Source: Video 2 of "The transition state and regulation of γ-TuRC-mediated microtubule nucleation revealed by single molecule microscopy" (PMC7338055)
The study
The authors purify the γ-tubulin ring complex (γ-TuRC) from Xenopus laevis egg extract, fix it to glass and film it with purified αβ-tubulin, to study how microtubules start to form and what controls this. It is an in vitro assay with no cells.

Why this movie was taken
It is part of the basic description of the assay, using a γ-TuRC that can itself be seen. γ-TuRC carries Alexa-568 and biotin (shown green) and is attached to a functionalised coverslip. Fluorescent αβ-tubulin from bovine brain (shown red) is then added at 10.5 µM; microtubules are seen in this channel. Colours are false colours. Single panel, both channels overlaid, filmed by total internal reflection fluorescence (TIRF) microscopy at about 33.5 °C. The printed clock gives seconds since the start of the reaction and runs from 180 to 478 s, about 2 s per distinct image. The bar in the frames is labelled 5 µm (the caption says 10 µm).

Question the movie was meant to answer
Where and when do microtubules appear relative to the labelled γ-TuRC, and how do they change over time?

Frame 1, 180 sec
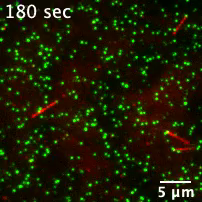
Γ-TuRC is a cone-shaped complex whose γ-tubulins form a ring that, as known from other work, templates a 13-protofilament microtubule. αβ-tubulin dimers dock on the ring and bind one another sideways. The first few make an unstable assembly, so nucleation is slow and chancy, but once a lattice closes, GTP-tubulin adds quickly at the plus end while γ-TuRC is expected to cap the minus end. Here there are no cells or accessory factors, only purified γ-TuRC held on glass and 10.5 µM tubulin. The experiment therefore asks whether single complexes are the birthplaces of microtubules, how often they fire, and which end then grows.

At 180 s nucleation has begun but is rare: hundreds of labelled γ-TuRC puncta coat the surface, yet only four clear microtubules are visible. Each is a few micrometres long (taking the printed 5 µm bar), so all started before this frame. Most of the tubulin is presumably still soluble, which would account for the diffuse haze. Each microtubule has a γ-TuRC signal at or near one end, most clearly in the pair close together, as expected for capped minus ends. With puncta this dense some overlap could be chance, and a single frame cannot show which end elongates.

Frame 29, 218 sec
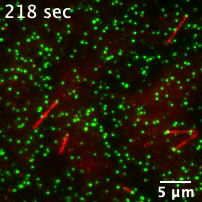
Growth is one-ended: αβ-tubulin adds to the free end while the γ-TuRC-marked end stays put. All four original microtubules lengthened by roughly 0.6 to 1.7 µm in 38 s (about 1 to 2.6 µm/min by the printed bar), and each extended away from its fixed punctum. This points to the free end being the plus end, although polarity is not marked, and fits a minus end capped by γ-TuRC. The longest microtubule on the left swings back and forth about its γ-TuRC, probably by thermal motion. It leaves other puncta behind as it sweeps, so those overlaps were chance, whereas the end contact is a real tether.

Two more microtubules have appeared, each ending on a γ-TuRC that was already on the glass at 180 s, which is what nucleation from a fixed complex predicts. The one below the left microtubule was already about 2 µm long when it came clearly into view at 192 s, vanished around 206 s and was back by 210 s, longer. It probably nucleated earlier and tilted in and out of the thin TIRF layer, so first sighting can lag true nucleation. Most γ-TuRCs still show no microtubule.

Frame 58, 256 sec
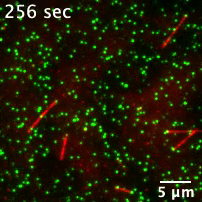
Tubulin keeps adding at the free plus ends while each γ-TuRC end stays anchored. The microtubules that can be measured gained about 0.8 to 1.2 µm in 38 s, roughly 1.3 to 1.8 µm/min by the printed bar. One of the right-hand pair now runs out of the field, so its full gain cannot be read. None has shortened by catastrophe, suggesting GTP-tubulin is still adding fast enough to keep the ends stabilised. The bottom one has grown until its plus end overlies a punctum that was already there, a chance overlap.

A short microtubule below the middle of the field came from elsewhere. It appears at 226 s, already roughly 1.5 to 2 µm long, and a γ-TuRC punctum that was not there at 224 s appears with it at one end. A γ-TuRC carrying its microtubule was therefore probably captured from solution. It swings widely about that complex, a flexible tether, and is dim by 256 s, probably because it tilts out of the TIRF layer.

Two γ-TuRCs already on the glass gain tubulin signal, one left of centre and one above and to the right of the swinging microtubule (from about 248 s); these may be nascent or upright microtubules. Nucleation remains rare: nearly all complexes are still bare.

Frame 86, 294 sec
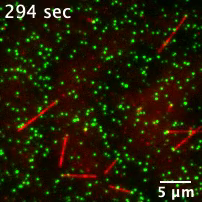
Established microtubules keep elongating at a near-constant rate. The four that can be measured fully gained 1.0 to 1.2 µm in 38 s, about 1.6 to 1.9 µm/min by the printed bar, always away from the fixed γ-TuRC end and without catastrophe. The bottom one has now grown past the punctum under its tip, confirming a chance overlap.

A horizontal microtubule appears at 264 s already about 5 µm long. Tubulin addition at this rate would take roughly three minutes, so it nucleated much earlier, out of view, and then settled onto the surface. A γ-TuRC punctum absent at 262 s appears with it and comes to rest at its left-hand end, so it probably landed carrying its own γ-TuRC; a second punctum under it was there before. Its other end then grew slightly, as expected if the carried complex caps the minus end. The swinging microtubule is back in view at about 3 µm, still pivoting on its γ-TuRC.

Two γ-TuRCs that were already present now carry short tubulin stubs, near the top and above the right-hand pair. These are better candidates for fresh nucleation on the glass, though tilted microtubules could look similar.

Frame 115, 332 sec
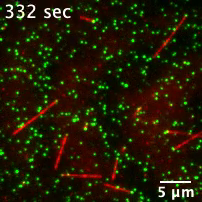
Αβ-tubulin keeps adding to the plus ends of anchored microtubules, while γ-TuRCs that sat bare on the glass begin producing their own. The two longest gained about 1.1 µm in 38 s (about 1.7 µm/min by the printed bar). Several others gained only 0.4–0.8 µm, perhaps partly because tilt shortens their apparent length. The horizontal microtubule lengthened only at its right-hand end, so its fixed left end is probably the minus end.

Nucleation from pre-existing complexes is now better supported. The stub near the top grew from about 1 to 2.2 µm, pivoting about its γ-TuRC, and near the swinging microtubule another existing punctum has carried a short stub since about 306 s.

The stub above the right-hand pair reached about 2.4 µm by 326 s, but only its γ-TuRC is visible at 332 s. It had been swinging and dimming, so it probably tilted out of the TIRF layer, though catastrophe or detachment remains possible.

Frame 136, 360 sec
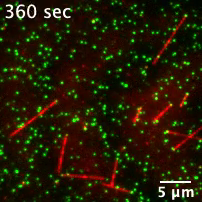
Γ-TuRC-anchored microtubules keep growing at their free plus ends. The longest one, upper right, gained about 1 µm in 28 s, while several others gained 0.4–0.6 µm, with no clear catastrophe.

The microtubule that vanished above the right-hand pair returned by 338 s on the same punctum, slightly longer, and is now about 3.8 µm. That strongly favours tilting out of the TIRF layer over shrinkage or detachment. The same probably explains two others: the top microtubule, about 2.8 µm at 356 s and unseen at 360 s, and the stub near the swinging microtubule, which lengthened to nearly 2 µm at 356 s before fading. Rapid catastrophe is not excluded. To the left of the returning microtubule, another γ-TuRC-associated stub has grown to about 2.4 µm.

A short microtubule near the right edge shows a tether failing. At 336 s it stands on a γ-TuRC that had itself landed there at about 320 s. By 338 s that punctum is gone and a faint, displaced microtubule is drifting nearby. By 344 s one rests about 3.5 µm away with a γ-TuRC at one end, where none had been. Most simply, the complex let go of the glass but kept its microtubule, and was caught again. Thus not every anchored microtubule nucleated where it sits.

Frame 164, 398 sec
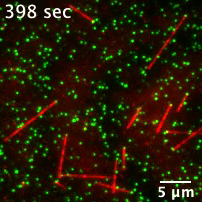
Γ-TuRC-anchored microtubules keep lengthening at their free plus ends, and new stubs keep appearing on complexes that were already on the glass. The two longest each gained about 1.1 µm in 38 s, still near 1.7 µm/min by the printed bar, and no catastrophe is evident.

Both microtubules whose disappearance was left open have come back on the same puncta, now longer: the top one at about 4.4 µm and the stub near the swinging microtubule at about 3.4 µm. This favours tilting out of the TIRF layer over depolymerisation. The microtubule above the right-hand pair swung about its upper γ-TuRC, leaving the puncta under its lower end, so only the upper contact is a tether.

A complex at lower left, bare until about 350 s, now carries a short, pivoting microtubule, a probable recent nucleation. The complex left of centre is different: it has carried tubulin signal since about 210 s, shows nearly 3 µm of microtubule at 388 s, and has faded again by 398 s, so an older microtubule that mostly points away from the glass is likely. The right-edge microtubule grows only away from the γ-TuRC it brought with it, as expected if that complex still caps its minus end.

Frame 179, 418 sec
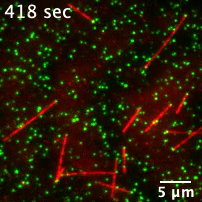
Αβ-tubulin keeps extending the free plus ends while the γ-TuRC ends act as flexible anchors. In 20 s, the two right of centre that hang from upper γ-TuRCs each gained about 0.9 to 1 µm, and the one near the swinging microtubule about 0.6 µm. The two longest gained only about 0.2 to 0.3 µm, less than their earlier rate predicts. Over so short an interval, tip fluctuations, tilt or measurement error could explain this spread. No catastrophe is evident.

The young lower-left microtubule swung by roughly a right angle, from pointing down to pointing up, without leaving its γ-TuRC. It lengthened only slightly, so this is rotation about a tether, probably thermal. The horizontal microtubule's growing right end swept down and back up while its left end stayed near its pivot, strengthening the view that the left end is the anchored minus end. Another microtubule swung across a bright γ-TuRC cluster, a chance overlap. No clear new nucleation is seen, and most complexes remain bare.

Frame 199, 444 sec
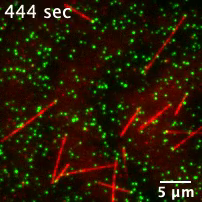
Young and middle-aged microtubules keep gaining tubulin at their free plus ends. The young lower-left one reached about 3.3 µm, and the γ-TuRC-anchored one right of centre gained about 0.7 µm in 26 s (1.6 µm/min by the printed bar).

Two older plus ends lag. The upper-right microtubule gained only about 0.2 µm, less than its former 1.7 µm/min predicts for a second interval; it may have slowed or paused, or shortened briefly and regrown. The bottom microtubule has gained almost nothing since about 400 s, with its tip lying against a γ-TuRC punctum. It may have paused, or been hindered there, but nothing in the frames shows which. Neither shows a sustained catastrophe. The longest left one has reached the field edge, so its rate can no longer be read.

A γ-TuRC beside the upper-right microtubule, bare until about 410 s, gains tubulin signal and then sends out a stub of about half a micrometre by 444 s. Signal first, then a growing tail, makes this one of the clearest nucleations on a fixed complex. Swinging about tethers continues. The long lower-left microtubule pulled away from its young neighbour, showing two separate microtubules. The one above the crossed pair has dimmed toward its plus end while its anchored part stays bright, which supports tilting out of the TIRF layer.

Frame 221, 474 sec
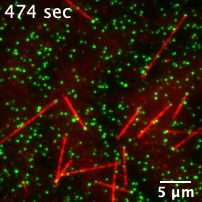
The most striking arrival this interval is probably an old microtubule, not a new one. Left of centre, a γ-TuRC with only a short trace of tubulin at 464 s bears a 6 µm microtubule at 466 s. Tubulin addition at about 1.7 µm/min would need over three minutes for that, so the polymer most likely grew out of the TIRF layer and swung down about its γ-TuRC. This complex has carried tubulin signal since about 210 s, which is time enough at that rate. The microtubule that had dimmed toward its plus end is likewise visible along its full length again by 450 s.

Plus ends keep growing: three right of centre gained about 0.8–1.1 µm in 30 s, and the upper-right one over 1 µm, so its slowdown was temporary. The bottom one is still stalled beside its punctum. The new stub near the upper-right microtubule has lengthened to roughly 0.9 µm. At far lower left, a γ-TuRC that has held tubulin signal since about 320 s shows a dim tail of about 2 µm at 474 s, more like a mostly upright microtubule dipping into the TIRF layer than fresh nucleation. No sustained catastrophe is seen, and most complexes remain bare.

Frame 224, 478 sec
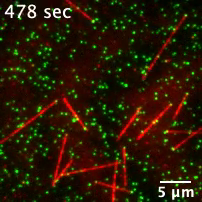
Thermal motion dominates these last 4 s, because tubulin addition at about 1.7 µm/min would lengthen a plus end by only about 0.1 µm, too little to measure here. The long lower-left microtubule shows this: its free lower end swings roughly half a micrometre across the base of its young neighbour, while its upper γ-TuRC end stays fixed. Small tip shifts elsewhere cannot be separated from wobble.

The far lower-left γ-TuRC loses its visible tail by 476–478 s but keeps tubulin signal at its base, as it has for minutes. Tilting out of the TIRF layer is therefore the likelier reading, though a short polymer could also depolymerise this fast.

Over the whole movie, visible microtubules rose from four to about fifteen, plus a few stubs, among hundreds of γ-TuRCs. Most are anchored by a γ-TuRC at the presumed minus end and grow only from the other, with no sustained catastrophe. Most of the later ones sit on complexes that were on the glass from the start, but three arrived together with a γ-TuRC. Nucleation thus appears rare and spread out in time, whereas elongation is mostly steady, though one plus end stalled and tilting blurs individual start times.

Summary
Γ-TuRC presents a ring of γ-tubulins on which αβ-tubulin can assemble. As known from other work, the first contacts are unstable, so starting is slow, whereas a closed lattice grows readily. At 180 s only four microtubules were visible among roughly 350 γ-TuRC puncta, and about fifteen, plus a few stubs, by 478 s. Most had γ-TuRC at one end, which stayed put while the free, presumed plus end took up tubulin. The upper-right microtubule grew from about 3.5 to 12 µm by the printed bar, averaging 1.8 µm/min; a companion movie at the same tubulin concentration gives about 2 µm/min, which favours the printed bar over the caption's. Tubulin appeared on about ten complexes that were on the glass at 180 s, with onsets spread from about 185 to 415 s. Three other microtubules (swinging, horizontal and right-edge) arrived already long, each with a new γ-TuRC at one end. Several vanished and returned longer, probably by tilting out of the thin TIRF layer, as with the 6 µm one that appeared at 466 s. No sustained catastrophe was seen, one plus end stalled, and nearly all complexes stayed bare.

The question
*Where:* at γ-TuRC. The clearest cases are puncta that were bare at first, gained tubulin signal and then sent out a growing tail, as near the top from about 270 s and beside the upper-right microtubule from about 415 s. Without γ-TuRC, a companion movie shows no microtubules at 10.5 µM by 449 s. The three arrivals nucleated out of view, probably on γ-TuRC in solution, and dense puncta make chance overlaps common. *When:* onsets are spread across the movie, but the four earliest began before 180 s and tilting delays first sightings, so exact start times are unclear. *Change:* microtubules lengthen from the free end while the γ-TuRC end stays anchored. Polarity is inferred, not marked. In related work with human γ-TuRC, minus ends grew from seeds but not from γ-TuRC-nucleated microtubules (PMC7280788).

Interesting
1. *Few complexes fire.* About ten of some 350 puncta gained tubulin in 298 s, roughly 3%. For human γ-TuRC about 0.5% fired in 9 min at 20 µM, and a partly open ring was proposed as the reason (PMC7280788). A high kinetic barrier, or many inactive or badly attached complexes, could explain it here; the rarity is clear and the cause unknown. Raising tubulin concentration, or adding candidate activators to the same complexes, would show whether bare ones can fire.

2. *One plus end stalls.* The bottom microtubule grew at about 1.3 µm/min from 256 to 398 s, then gained almost nothing for 80 s with its tip against a γ-TuRC punctum, while neighbours kept growing. It could be a chance pause, an obstruction or tilt. I am confident of the stall, not of its cause. Comparing many tips that do and do not meet a punctum would test it.

3. *The γ-TuRC end pivots, and the weak link may be the glass.* Swings of up to about a right angle without release suggest a flexible attachment. The right-edge microtubule appeared to leave one site at 336–338 s and re-anchor 3.5 µm away by 344 s with a γ-TuRC at its end, as if the surface bond failed before the γ-TuRC–microtubule bond. The pivoting is clear; the slip is one event, with the punctum out of sight for a few frames. Comparing linkers of different stiffness and strength, at faster frame rates, would help.

